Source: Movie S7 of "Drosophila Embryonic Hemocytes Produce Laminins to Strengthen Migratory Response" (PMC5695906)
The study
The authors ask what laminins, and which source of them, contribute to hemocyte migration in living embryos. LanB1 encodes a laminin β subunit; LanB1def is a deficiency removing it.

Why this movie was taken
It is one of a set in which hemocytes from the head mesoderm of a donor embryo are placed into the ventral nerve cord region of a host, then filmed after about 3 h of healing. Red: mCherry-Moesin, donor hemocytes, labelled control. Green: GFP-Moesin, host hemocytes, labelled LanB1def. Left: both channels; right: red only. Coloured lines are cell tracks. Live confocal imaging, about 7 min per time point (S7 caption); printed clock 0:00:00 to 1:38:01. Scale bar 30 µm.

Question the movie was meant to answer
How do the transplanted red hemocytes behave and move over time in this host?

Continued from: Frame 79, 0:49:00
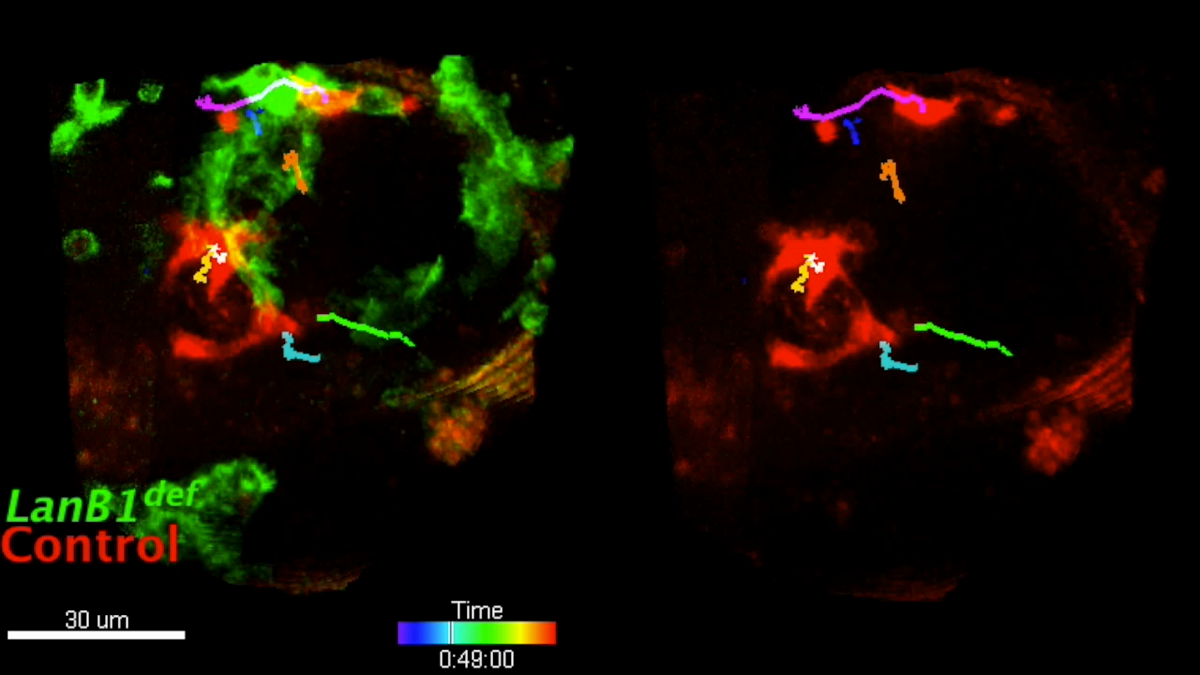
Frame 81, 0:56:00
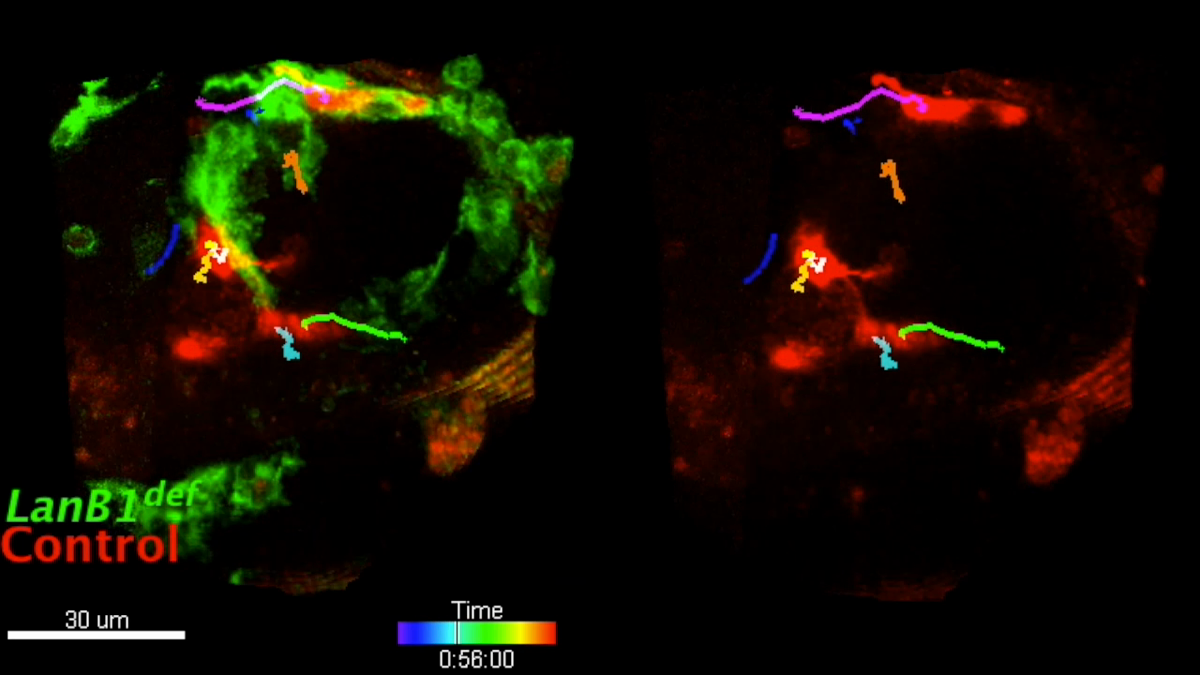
The donor ring comes apart within 7 minutes into a compact body beside the host band, a rounded separate body and an elongated cell. Only a faint mCherry-Moesin strand still joins the compact body to the elongated cell. The ring was therefore probably several hemocytes in contact, which argues against my earlier large vacuole. The compact body draws in and sends a thin process about 10 µm past the host band, ending in a wider, lamella-like tip. Donor cells can still polarise, but the body barely advances, perhaps for lack of traction or space.

The trailing donor cell's track reaches the elongated cell, ending the convergence in contact. At the host mass, the outer donor cell becomes continuous with the spot ahead, favouring a protrusion or second cell over a fragment, while a small donor body nearby nearly vanishes by engulfment or depth change.

Host hemocytes re-form a thin link between arc and lower strand, so their separation was reversible. The new track beside the compact body follows no clear donor cell.

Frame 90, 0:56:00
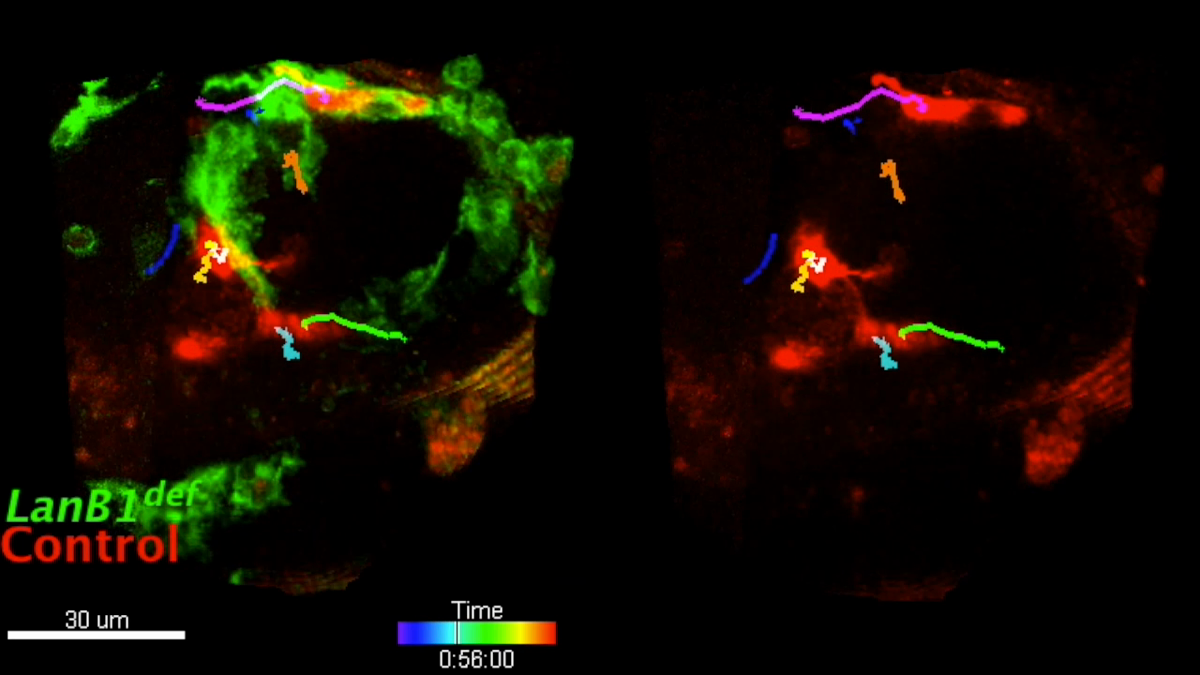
Neither donor nor host hemocytes move here. The clock stays at 0:56:00, and every outline, strand and track end is unchanged, so this is the 56-minute time point held on screen. It cannot show whether the compact donor body's new process will pull the body forward or retract.

The tracks so far suggest two kinds of donor behaviour. The trailing cell has followed a nearly straight path of about 20 µm since its start, part of which is no longer drawn; this is only about 0.4 µm/min but persistent, whereas several other tracks double back within roughly 5 to 12 µm. Donor cells can therefore probably hold a direction, and their limited spread may reflect weak traction, crowding or mutual contact more than a failure to polarise. The trailing cell's straightness could also come from tension along its former strand. The longest track, at the host mass, includes the doubtful 11 µm jump, so it is poor evidence of sustained speed.

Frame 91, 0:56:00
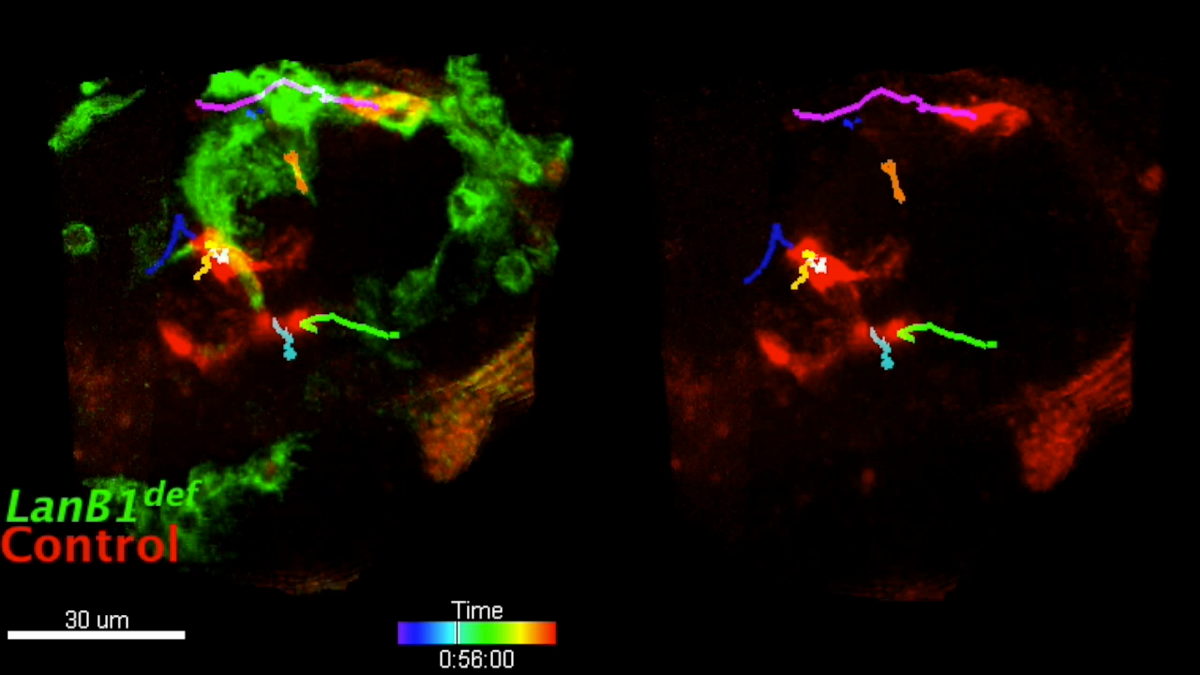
Donor hemocytes keep protruding and retracting with little dispersal. Shapes and tracks change under an unchanged clock, so this is probably the 63-minute time point. At the host mass, the outer donor cell's track gains about 9 µm, but its front barely advances while its trailing part disappears. The gain therefore mostly reflects rear retraction, or loss of a second cell from view.

The compact body's process neither retracts nor pulls the body far: its tip fans into a broader lamella, suggesting branched actin growth with limited traction. The separate rounded body extends a curved arm toward the elongated cell, partly rebuilding the ring. The elongated cell shortens into two rounded bodies, probably the touching leader and trailing cell, and the trailing track hooks back about 3 µm, possibly a weak contact repulsion.

Host hemocytes spread from the dense mass into a wider meshwork. In the opposite arc, two show rounded cortical GFP-Moesin rings, consistent with rounding up or large vacuoles.

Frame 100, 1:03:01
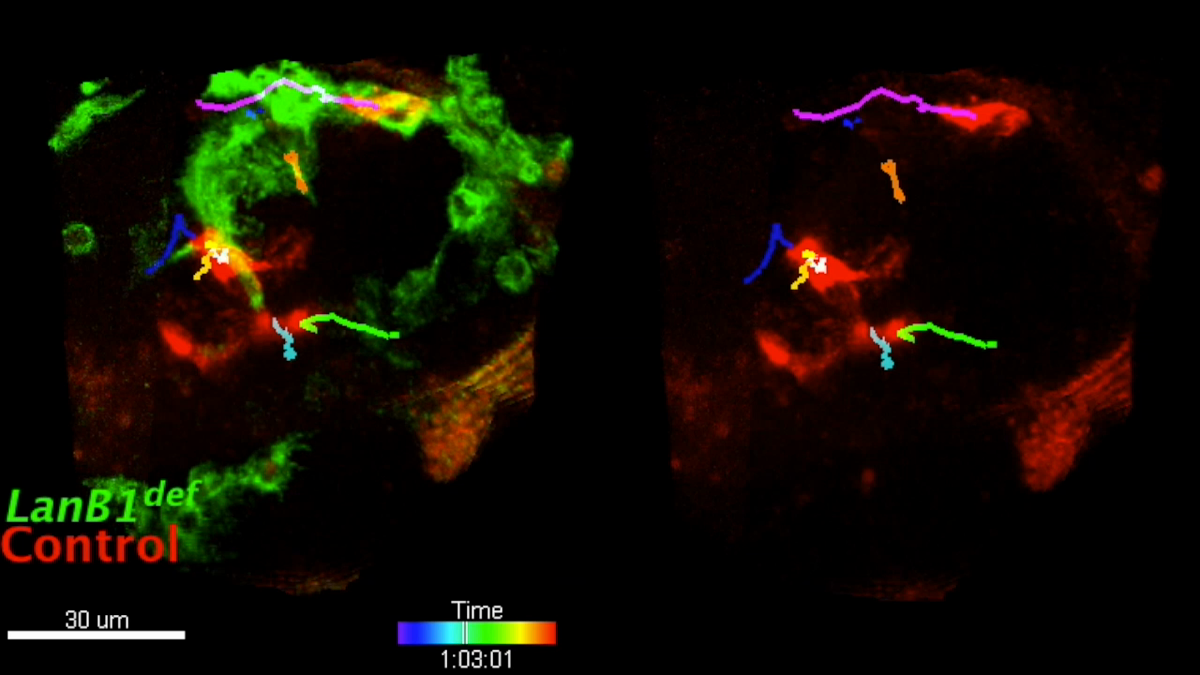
Donor and host hemocytes do not move here: every outline, contact and track end stays the same as the clock catches up to 1:03:01. The last rearrangements therefore belong to the 63-minute time point, and this stillness is not a pause in migration.

The held view qualifies my earlier reading of short tracks as limited spread. Two short tracks near the host mass now lie where there is little or no mCherry-Moesin, so those donor bodies have faded, left the imaged depth or been engulfed. Their tracks may be short because the cells were lost, not because they were confined. The trailing donor cell is still traceable, about 18 µm from its original start, a net rate near 0.3 µm/min. That is slow, but one cell cannot separate poor traction without host laminin from crowding or contact with neighbouring donor cells.

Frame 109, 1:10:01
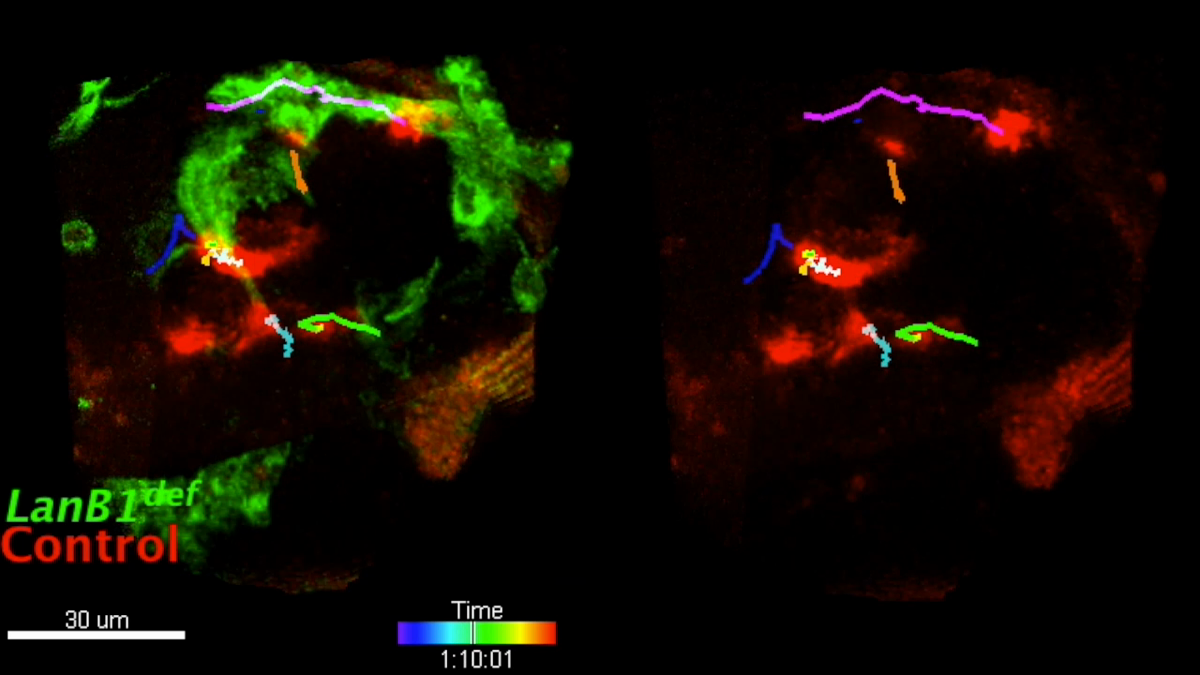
Donor hemocytes turn some of their protrusion into short-range movement, with both fronts and bodies shifting over these 7 minutes. The compact body's fanned process becomes a broad, curved lamella, and its track follows about 3 µm in that direction, so traction is less limited than I suggested. The outer donor cell contracts its rear and rounds up against the host arc, moving about 5 µm (0.7 µm/min). The separate rounded body withdraws its arm, while the elongated cell sends out several processes.

mCherry-Moesin reappears under the host mass near a track that had lost its cell. This favours movement in depth over engulfment there, though another donor cell could have arrived.

Host hemocytes remodel too. The lower strand separates from the arc as a spindle, one rounded cell elongates, and a distant group spreads into a sheet. The oldest parts of several tracks are now missing, so they show recent paths, not total displacement.

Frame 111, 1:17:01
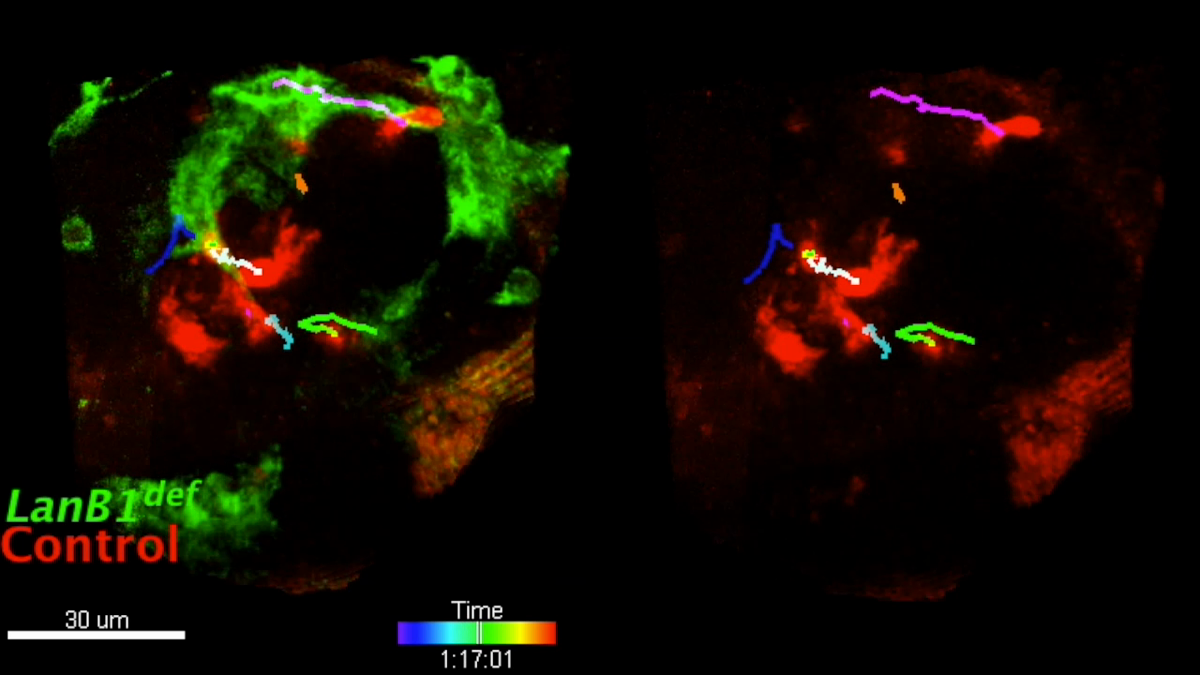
Control donor hemocytes are now dispersing over short distances. The compact body's track gains about 3 µm in 7 minutes (near 0.5 µm/min) as it pulls away from the host band, leaving there a small mCherry-Moesin body with its own short track. That remnant may be a second donor cell, so the body's departure is part separation and part rear retraction. Its broad lamella condenses into a thick, forked front whose tip barely advances, so the cell is catching up with an anchored protrusion. That implies working adhesion and probably actomyosin contraction at the rear.

The trailing donor cell moves another 2 to 3 µm away from the elongated cell, and a gap opens between them. It has now backed off about 6 µm since contact, which strengthens the case for contact repulsion that I had called weak, though strand recoil could contribute. The elongated cell reaches up along the host band to touch the compact body, while the rounded body sends an arm upward, so together they nearly rebuild the ring. The outer donor cell stretches along the host cells without track gain.

In the opposite host arc, one cell's GFP-Moesin ring fills in, so that apparent hollow was transient, or has left the imaged depth.

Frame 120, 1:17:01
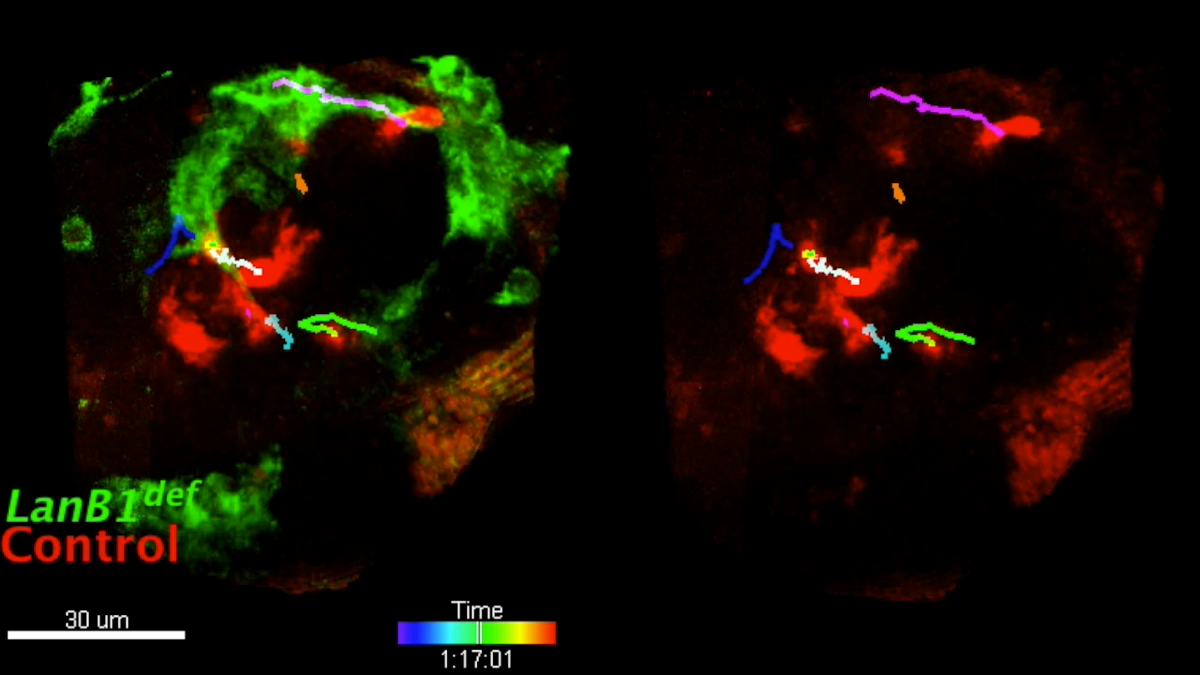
Neither donor nor host hemocytes move here: every outline, contact and track end is unchanged and the clock stays at 1:17:01. This is the 77-minute time point held on screen, so it cannot show whether the compact body will pass its forked front or stall behind it.

The held view does show where that donor cell is heading. Its visible track runs about 10 µm away from the host band, and its lamella points into the space enclosed by the host arc, where no labelled hemocytes lie. Leaving a crowded contact for open ground would fit contact repulsion, though unlabelled tissue or a guidance cue there could also steer it.

My inference of working adhesion does not identify its ligand. The cell's own laminin is one candidate, but other matrix proteins or any maternally supplied laminin could also give grip, and host hemocytes labelled laminin-deficient have moved too.

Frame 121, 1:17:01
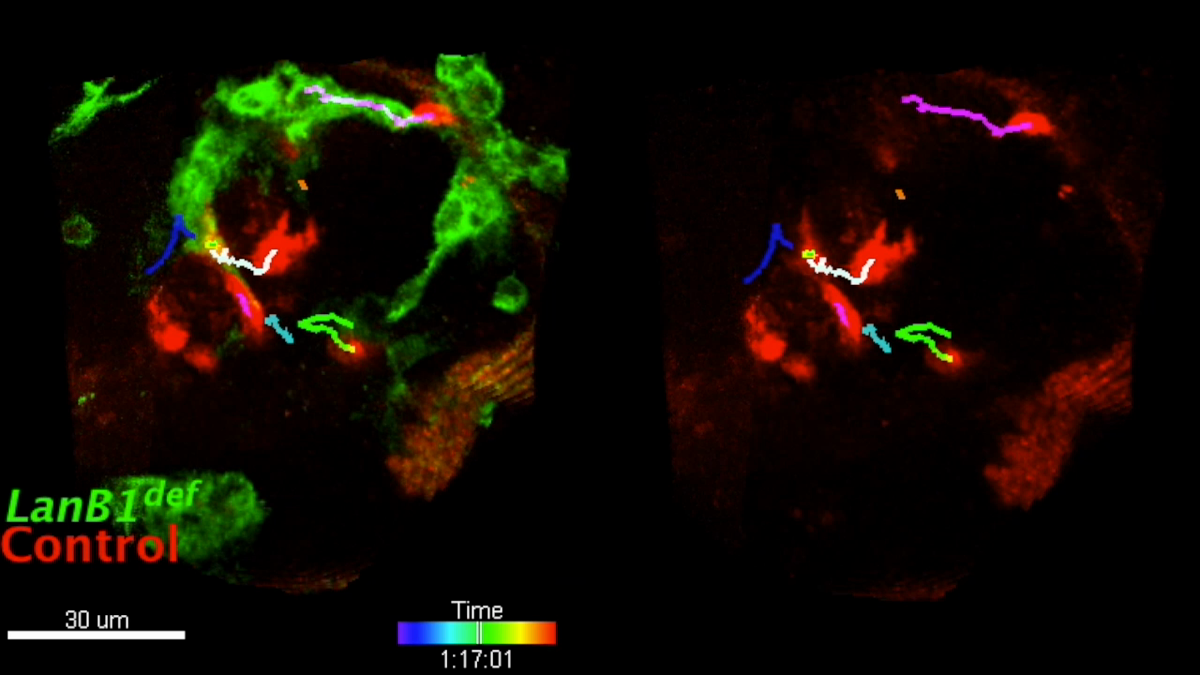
Control donor hemocytes keep dispersing by extending a front, then drawing the body up to it. The clock has not changed, but cells and tracks have, so this is probably the 84-minute time point. The compact body's track turns and gains about 4 µm (near 0.6 µm/min) toward its forked lamella. The rear closes up while the tips hardly advance, so the front is probably an anchor for contraction.

The elongated cell lets go of the compact body and narrows to a spindle pressed against the host band, its new track gaining about 4 µm along the band. The trailing donor cell moves another 4 µm the other way, so the two former partners are separating, a sustained retreat that fits contact repulsion better than a brief strand recoil. The rounded body loses its arm and splits into smaller bodies, reopening the ring. The outer donor cell's 4 to 5 µm track gain again mostly reflects a shortening rear.

In the opposite host arc, a long process now joins the spindle-shaped host cell, and a dark hollow reappears, favouring a persistent vacuole that shifts in depth. mCherry-Moesin specks there may be engulfed donor fragments.

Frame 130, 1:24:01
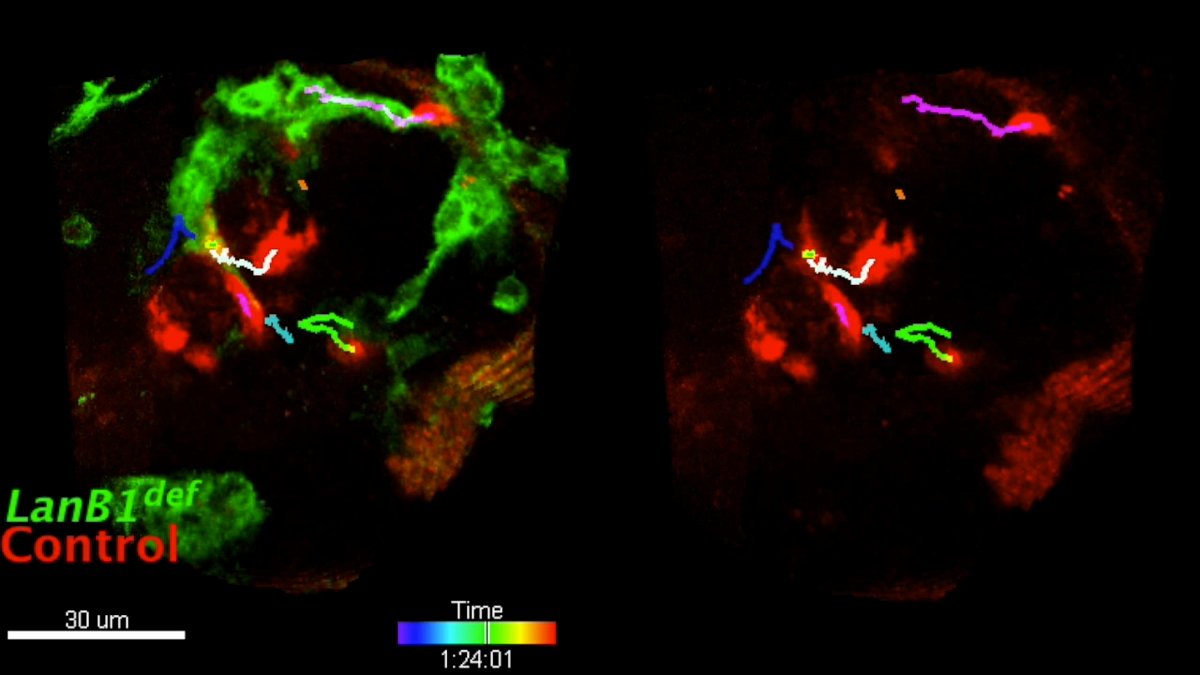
Neither donor nor host hemocytes move here: outlines, contacts and track ends stay the same as the clock catches up to 1:24:01. The latest advance of the compact body and retreat of the trailing cell therefore belong to the 84-minute time point, and this is not a pause in migration.

The held view shows how differently these donor cells have fared. The outer donor cell has travelled farthest: if the flattened cell seen at 35 minutes is the same one, its centre has moved about 25 µm along the host arc in 49 minutes, near 0.5 µm/min, so repeated stretching and rear retraction have added up to real migration. The compact body has a net gain of about 11 µm away from the host band. The trailing cell's visible track is a hairpin, about 9 µm toward the elongated cell and about 10 µm back, ending about 4 µm from where the visible part begins, so contact repulsion, if one cell made both legs, has reversed its direction without yet increasing its spread. Two donor pieces remain along the host band, the spindle-shaped elongated cell and a small tapered body where the compact body started.

